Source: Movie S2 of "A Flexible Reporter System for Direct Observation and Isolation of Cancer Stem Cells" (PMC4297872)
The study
The authors build a lentiviral fluorescent reporter, SORE6, driven by six repeats of a SOX2/OCT4 response element, intended to mark cancer stem cells. They test it in human breast cancer cell lines, primary tumour cultures and mouse xenografts.

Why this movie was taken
It is part of the chemotherapy tests. Unsorted cultures of the human breast cancer line MCF10Ca1h carrying SORE6-GFP were given drug at time 0 and imaged live every 3 h over 39 h (IncuCyte, 20x objective). The drug is uncertain: the movie title says paclitaxel, its description says 50 nM doxorubicin. A separate movie shows vehicle-treated cells. Single panel: grey is phase contrast, showing all cells; green is destabilised GFP from the reporter, marking cells with SOX2/OCT4 activity (SORE6+). Cells without green are called SORE6−. The clock at lower right gives day, hours:minutes; scale bar 200 µm.

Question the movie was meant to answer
How do green and non-green cells in the same culture behave over time after the drug is added?

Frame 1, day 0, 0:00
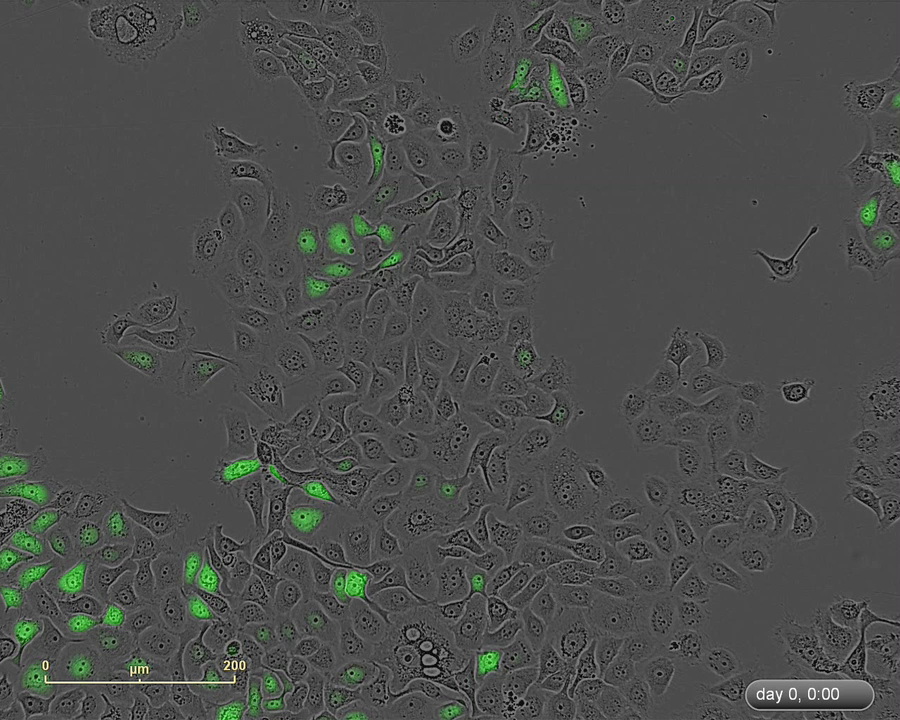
This is a mixed population of MCF10Ca1h breast cancer cells, epithelial cells that grow attached in sheets and islands. SORE6 reads out transcription driven by SOX2 and OCT4, stemness factors active in only a minority of the cells. Because its GFP is destabilised, brightness follows recent promoter activity, so a cell could lose signal by switching the program off as well as by dying. The experiment asks whether SORE6+ cells withstand the drug better than SORE6− neighbours sharing the same medium. The two candidate drugs act differently: paclitaxel stabilises microtubules and typically arrests cells rounded in mitosis, whereas doxorubicin poisons topoisomerase II and damages DNA.

At time 0 the culture looks largely healthy and not yet affected. Most cells of both kinds are flat and spread, with distinct nuclei and nucleoli, and bare substrate remains for them to grow into. SORE6+ cells range from bright to barely detectable, so the state is graded; they gather in patches, most densely at the lower left, probably reflecting shared ancestry or local conditions. A few cells are already abnormal: large vacuolated cells, and one breaking into fragments near the upper SORE6+ group. Some stress and death therefore precede any drug effect.

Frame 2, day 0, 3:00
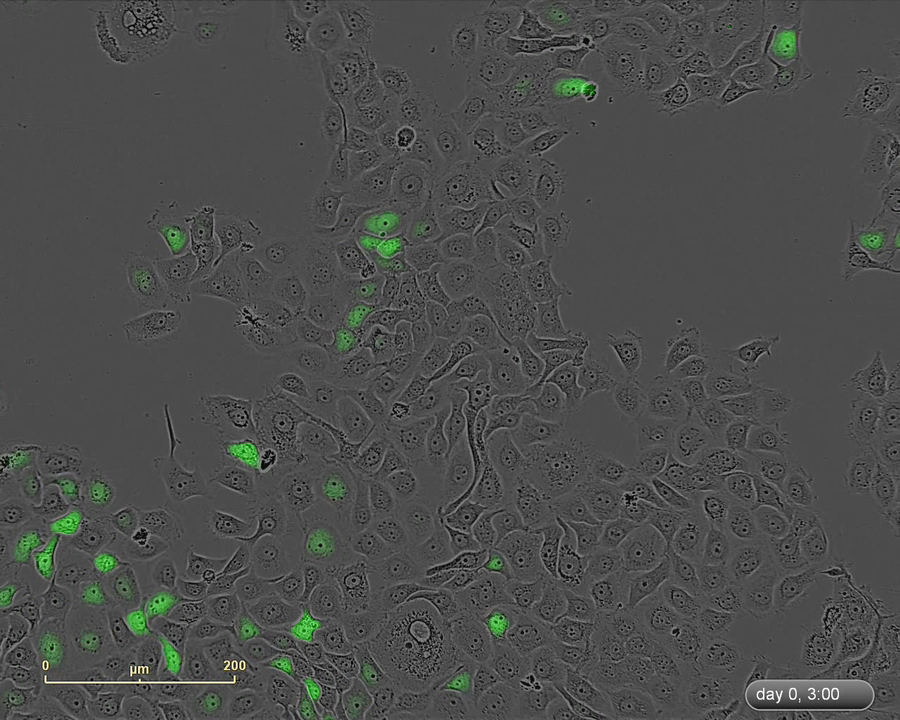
The culture is still behaving like a living, motile epithelium three hours into treatment, but SORE6 activity is already falling. Cells of both kinds remain mostly spread with clear nucleoli, while neighbours have rearranged and island edges have moved; one SORE6− cell at the gap above the lower-left patch trails a long, thin process. The drug has therefore not broadly disabled adhesion or the cytoskeleton.

Death is scattered: several compact, dark bodies now sit among spread cells, some against bright SORE6+ cells, and the fragmented cell near the upper group is no longer visible. These are probably apoptotic cells, but with similar debris at time 0 they cannot be pinned on the drug.

Few cells are rounded. A fast mitotic block might already have begun to accumulate some, so this leans slightly toward doxorubicin without excluding paclitaxel.

About a third fewer SORE6+ cells are bright than at time 0, without matching death. In the upper group, two of three labelled cells have probably become the spread, almost unlabelled pair now lying there. With destabilised GFP, three hours of reduced promoter activity could do this; cells leaving the view add to the loss. A bright cell has appeared in the upper-right island, where migration and activation cannot be separated.

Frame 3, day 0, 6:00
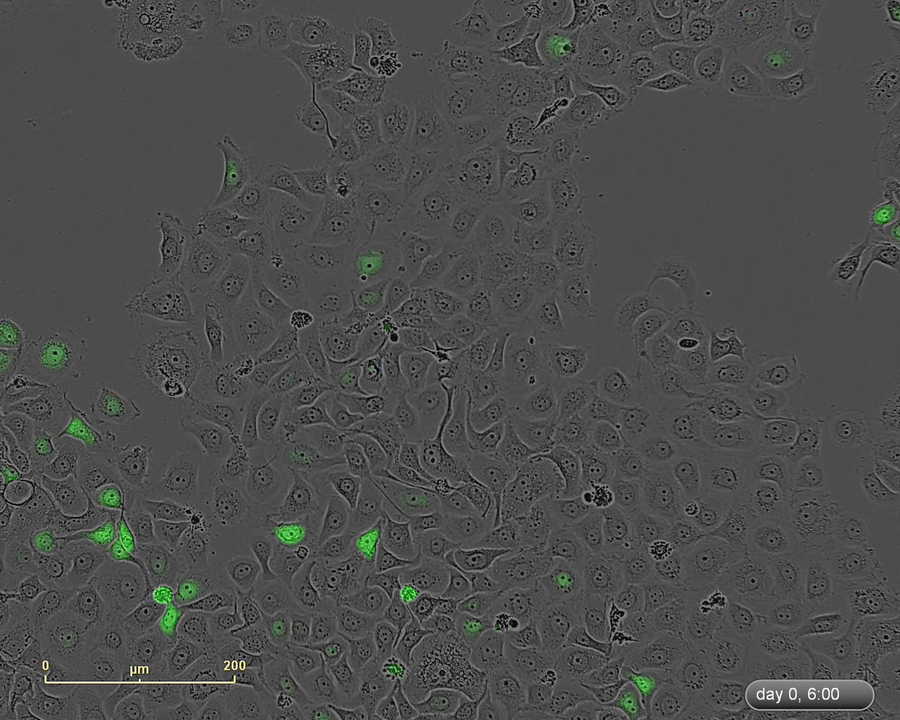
Apoptosis is probably becoming more frequent, and it now includes SORE6+ cells. More cells have shrunk into compact, beaded bodies, mainly SORE6− cells scattered through the central and right-hand sheet. In the lower-left patch a bright SORE6+ cell has rounded and blebbed beside two spread SORE6+ neighbours, and at least one more SORE6+ cell near the bottom centre looks similar. Its retained GFP suggests that it was expressing the reporter shortly before it collapsed, so SORE6 activity does not guarantee survival.

Most cells of both kinds stay flat, with clear nucleoli, and keep moving, partly filling the gap above the lower-left patch. Few are smoothly rounded, so there is still no mass mitotic arrest.

SORE6 activity is also falling in cells that are alive. In the central sheet, one cell that can be recognised by the dark granule beside its nucleus has lost roughly 60% of its time-0 signal while staying fully spread, and its once-bright neighbours are faint or gone. With a fast-turnover GFP, reduced promoter activity is the likeliest cause in that cell; doxorubicin could also suppress transcription generally. Death and movement explain other losses. No survival advantage is evident yet.

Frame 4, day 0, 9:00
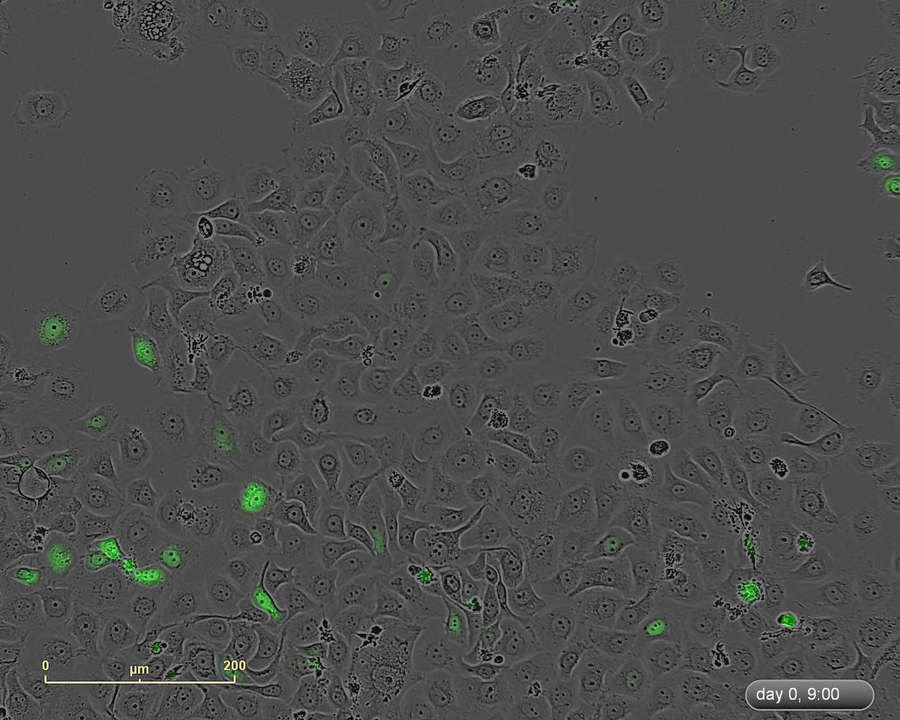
SORE6 activity has almost gone from the central sheet although its cells are alive, while apoptosis spreads and still takes both cell types. The central cell marked by a dark granule beside its nucleus is still flat but only faintly labelled, about 2% of its time-0 signal, and no bright cell remains around it. Little debris lies there, so dimming rather than death explains much of this loss.

New clusters of beaded, blebbing remnants have formed across the sheet, mostly from SORE6− cells, many of which were spread in the previous frame. The SORE6+ cell that was blebbing in the lower-left patch is probably now the small bright fragment wedged between spread SORE6+ neighbours. Several shrunken bodies in the lower right also carry signal where no bright cells stood at 6:00. They may be SORE6+ cells that moved in, or dim cells whose GFP became concentrated as they shrank; dying-cell autofluorescence could add to it.

The brightest SORE6+ cells in the lower left remain spread and motile, so the promoter has not been shut off everywhere. Most cells remain flat, without widespread mitotic rounding. Because SORE6− cells are far more numerous, their many deaths do not yet show a survival difference.

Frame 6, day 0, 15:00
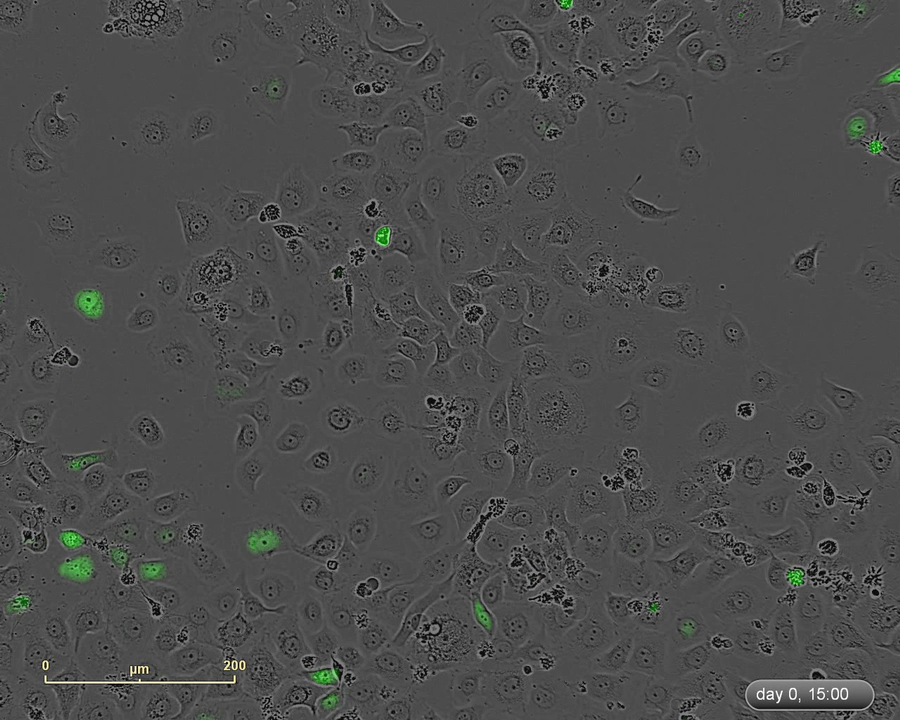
Apoptosis is now thinning the sheet faster than survivors refill it: beaded remnants have merged into large clusters, densest toward the lower right, and bare substrate has opened above the lower-left SORE6+ patch. Migration away may contribute to that gap.

SORE6+ survivors follow divergent fates. The spread SORE6+ cells of the patch at 9:00 can nearly all be matched to living cells at 12:00, so dimming, not collapse, accounts for most of its fading, and the bright cell to its right has lost nearly half its signal while staying spread. Yet a large cell within the patch and the isolated cell to the left have each roughly doubled in signal, still flat, so some promoters are becoming more active under drug. The dying SORE6+ fragment seen at 9:00 stayed bright at 12:00, but by 15:00 the debris there had largely lost its signal: dead SORE6+ cells soon pass for SORE6− debris.

The compact bright body in the upper central sheet lies where the granule-marked cell, spread and by then unlabelled, lay at 12:00. It is probably a shrinking cell, with residual GFP concentrated or autofluorescence added, rather than one newly activating SORE6.

With few rounded cells after 15 h, doxorubicin looks likelier than paclitaxel. A survival advantage is not yet evident.

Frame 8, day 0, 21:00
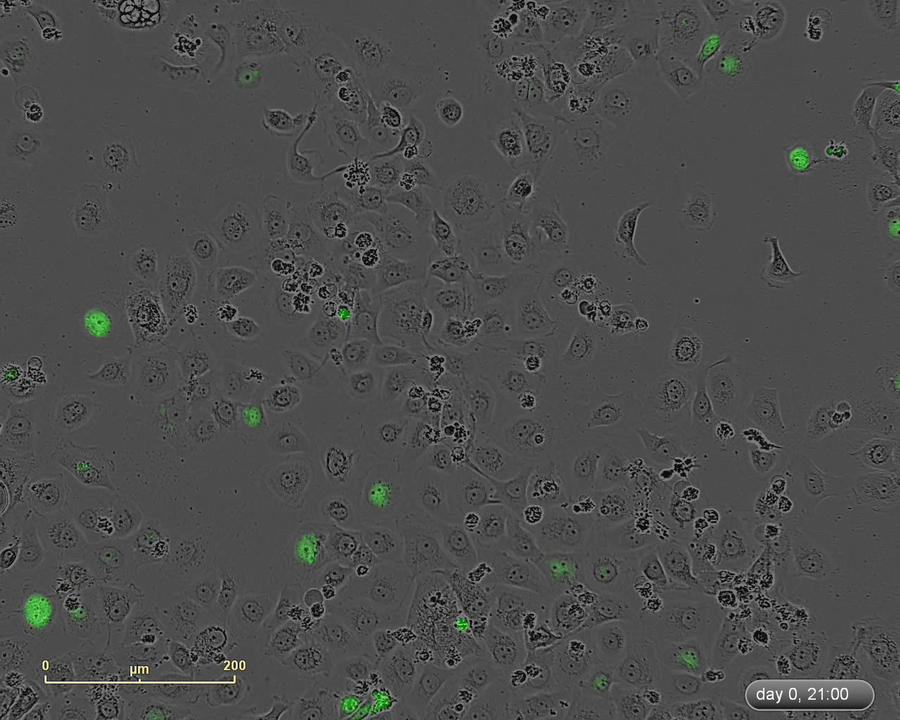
Apoptosis keeps thinning the sheet, while SORE6 activity is shifting among the survivors. Beaded remnants now crowd the lower right and the upper-central sheet, with wider bare substrate between living cells. Smoothly rounded cells remain few.

SORE6+ cells are still dying: the elongated one beside the large vacuolated cell collapsed by 18:00 and persists as a bright fragment against that cell. The compact upper-central cell shrank further and lost nearly half its signal by 18:00, as a dying cell would; the small bright fragment in nearby debris may be what is left of it.

In the lower-left patch, some SORE6+ cells stay spread while dimming, so reporter activity is falling in living cells. The very bright cell there does the reverse, gaining about half again in signal since 15:00 without shrinking, while the isolated cell at left and the bright cell to the patch's right hold roughly steady.

A spread cell in the central sheet, faint at 18:00, is now over four times brighter and larger in labelled area, suggesting activation rather than concentration. The drug could be inducing the program, but activity may simply fluctuate. A SORE6+ count therefore mixes survival with state switching, and neither can yet be called resistance.

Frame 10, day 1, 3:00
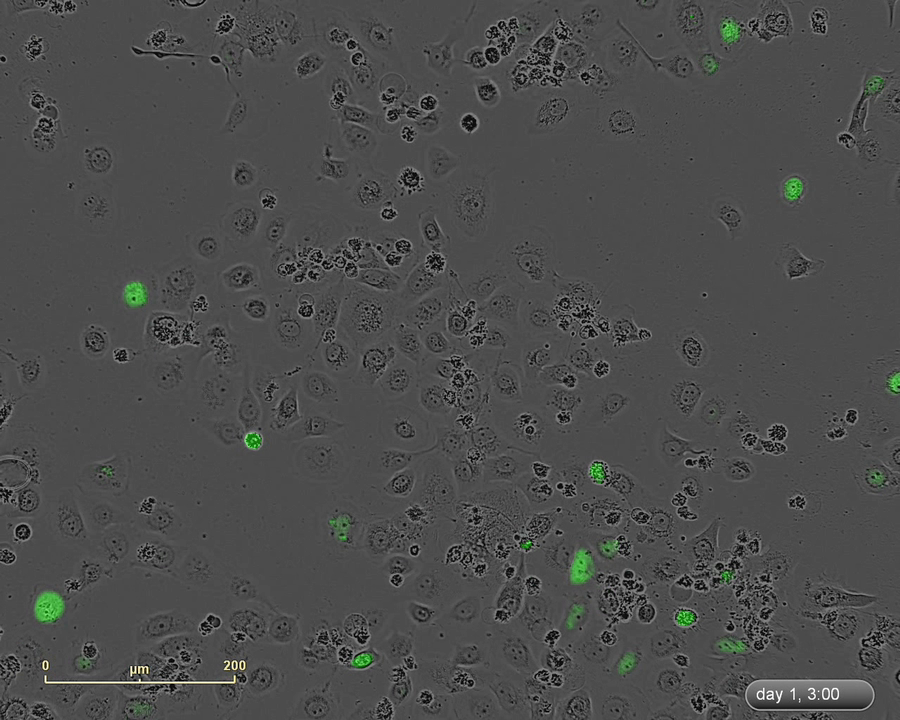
Survivors continue to diverge as apoptosis thins the sheet: bare substrate has widened around the lower-left patch, and beaded remnants crowd the lower right. Many SORE6− cells remain spread with clear nucleoli, so survival is not confined to SORE6+ cells.

SORE6 activity is rising in some living cells. One faint, spread cell in the lower-central sheet brightened stepwise over six hours with little displacement and without shrinking, which favours promoter activation over migration or GFP concentration. More compact bright bodies near the debris fit shrinkage better.

Activation does not ensure survival. The central cell that was newly bright at 21:00 probably collapsed by midnight, and its signal then vanished. The bright cell right of the lower-left gap, spread until midnight, is now a small granular sphere, probably dying, while another SORE6+ cell nearby is dimming but still attached.

The very bright lower-left cell and the isolated left-hand cell persist, the latter still migrating. Their endurance suggests tolerance, but such cells are too few to establish it.

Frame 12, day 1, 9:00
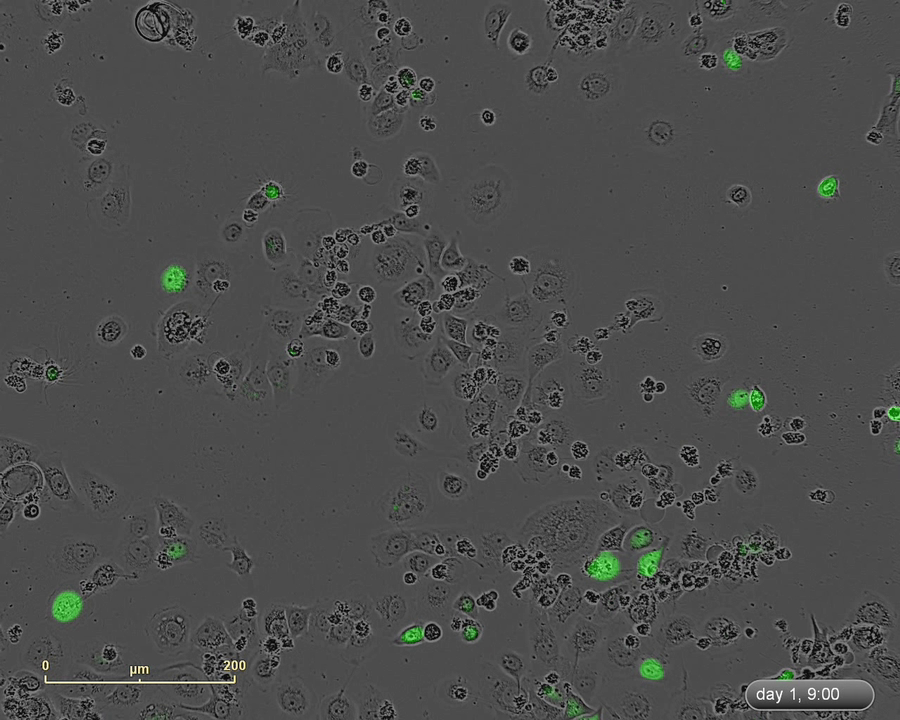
The surviving population is being reshaped by SORE6 activation as well as by death. Two faint SORE6+ cells below the bright lower-central cell brightened three- to fourfold in steps over six hours, and a dim cell in the sparse region further right also became bright beside a second labelled cell. The first two stay spread, which favours increased promoter activity over shrinkage, though slower GFP turnover is possible.

The bright lower-central cell meanwhile met a dying one. A granular, labelled body, probably an apoptotic SORE6+ cell, lay against it at 6:00 and overlaps its edge now. It may be clinging there or being engulfed, and it adds borrowed signal to that cell.

The opposite switch also occurs: the dimming cell right of the lower-left gap stays spread but is almost SORE6− now. The granular sphere near it probably became debris with little signal, supporting the reading that it was dying. A bright cell at upper right has contracted and may follow.

Apoptotic remnants accumulate in both the central sheet and the lower right, yet spread SORE6− cells survive too. The two long-lived bright cells at left remain attached. SORE6+ cells look more prominent among survivors, but activation could produce that without better survival.

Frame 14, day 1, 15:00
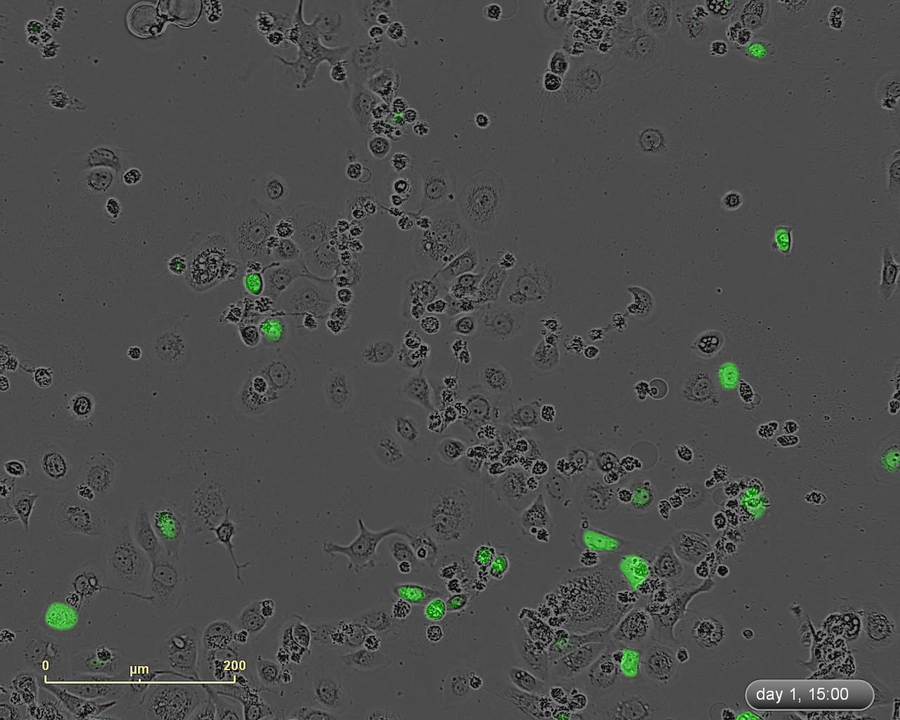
By 39 h, long-lived SORE6+ cells are still dying while other cells gain reporter activity. The isolated left-hand cell, so long enduring, shrank to half its area by 12:00 beside the vacuolated cell and is now probably the faintly labelled remnant there, so its persistence was delayed death rather than lasting tolerance. One of two adjacent SORE6+ cells at right also collapsed, its signal gone within 3 h; its partner stays attached and bright.

The clearest gain is in a cell of the former lower-left patch, which doubled in signal since 9:00 and stays spread. Two faint cells in the left-central sheet brightened too, but became compact, which could concentrate GFP. Two bright lower-central cells remain spread and motile, and a neighbour stays dim but attached. The granular body met by one of them now lies within its outline and travels with it, probably engulfed or riding on top. The very bright lower-left cell endures.

Spread SORE6− cells also survive among abundant remnants, and no wave of mitotic rounding appeared, still favouring doxorubicin. SORE6+ cells form a larger share of survivors than at 12 to 15 h, but rough counts do not put it above the share at time 0. Activation, fading and death all contribute, so selective resistance is not shown.

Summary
SORE6 reports SOX2/OCT4-driven transcription in MCF10Ca1h cells. Its destabilised GFP tracks recent activity, so signal falls through death or switching off and rises through activation. At time 0 most SORE6+ and SORE6− cells were spread, with SORE6+ cells a graded, patchy minority. From 0 to 12 h bright SORE6+ cells fell to about a quarter of their starting number, before much of the sheet had died; in the central sheet a followed cell lost its signal while still spread, so part of the loss was dimming. Scattered death was visible by 3 h and had reached both types by 6 h. From 9 h onward probable apoptosis left clusters of beaded remnants, and cell cover fell from about 70% to about 40%. Some attached cells brightened, at least two by 15 h and more after 21 h, while others faded or collapsed. In the companion vehicle movie the sheet instead filled the field by about 24 h, and bright cells rose to 27 h before declining. Death without a wave of mitotic rounding favours doxorubicin over paclitaxel, as does the dose, since the source's figure legend gives 50 nM for doxorubicin and 25 nM for paclitaxel; morphology alone cannot settle it.

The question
The movie answers partly. SORE6− cells dominated the losses, but they were also far more numerous, and many remained spread at 39 h. SORE6+ cells were not protected as a class: some blebbed at 6 h, and the long-lived left-hand cell collapsed late (33 to 39 h). Others stayed bright and attached, notably the lower-left cell. By rough count SORE6+ cells were about one in six attached cells at 0 h, one in twenty at 12 h and one in eight at 39 h. Their share recovers late but does not clearly exceed the start, and activation supplies part of the recovery. The source's legend reports selective killing of SORE6− cells, and in prostate cancer lines docetaxel enriched SORE6+ cells two- to threefold (PMC6769476); this single field neither shows nor refutes that. Lineage-tracked counts across many fields would be needed.

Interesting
1. SORE6 activity dropped before the sheet thinned (0 to 12 h), while the vehicle culture showed no such sustained decline. I am confident that living cells dimmed, less so why: the drug could dampen transcription generally or this program in particular. A constitutive destabilised-GFP control and permanent labelling of sorted SORE6+ cells would separate these.

2. Attached cells gained signal several-fold without shrinking (by 15 h, and from 21 to 39 h), suggesting plasticity under stress. Confidence is moderate: slower GFP turnover could contribute, and SORE6 signal also rises and falls in the vehicle culture. Sorted SORE6− cells could be treated and imaged often, with a mutated-element control and SOX2/OCT4 staining.

3. Survivors may be engulfing dead neighbours. A granular, labelled body met a bright lower-central cell at 30 h and lay within its outline by 36 h; the vacuolated cell at left, followed from 15 to 39 h, carries remnants along and becomes more granular. Engulfment by chemotherapy-surviving senescent tumour cells is known elsewhere (PMC9632905). Confidence is low to moderate, since bodies could ride on top, and large vacuolated cells existed before treatment. pH-sensitive labelling of dying cells and optical sections would test uptake, and washout imaging any survival benefit.

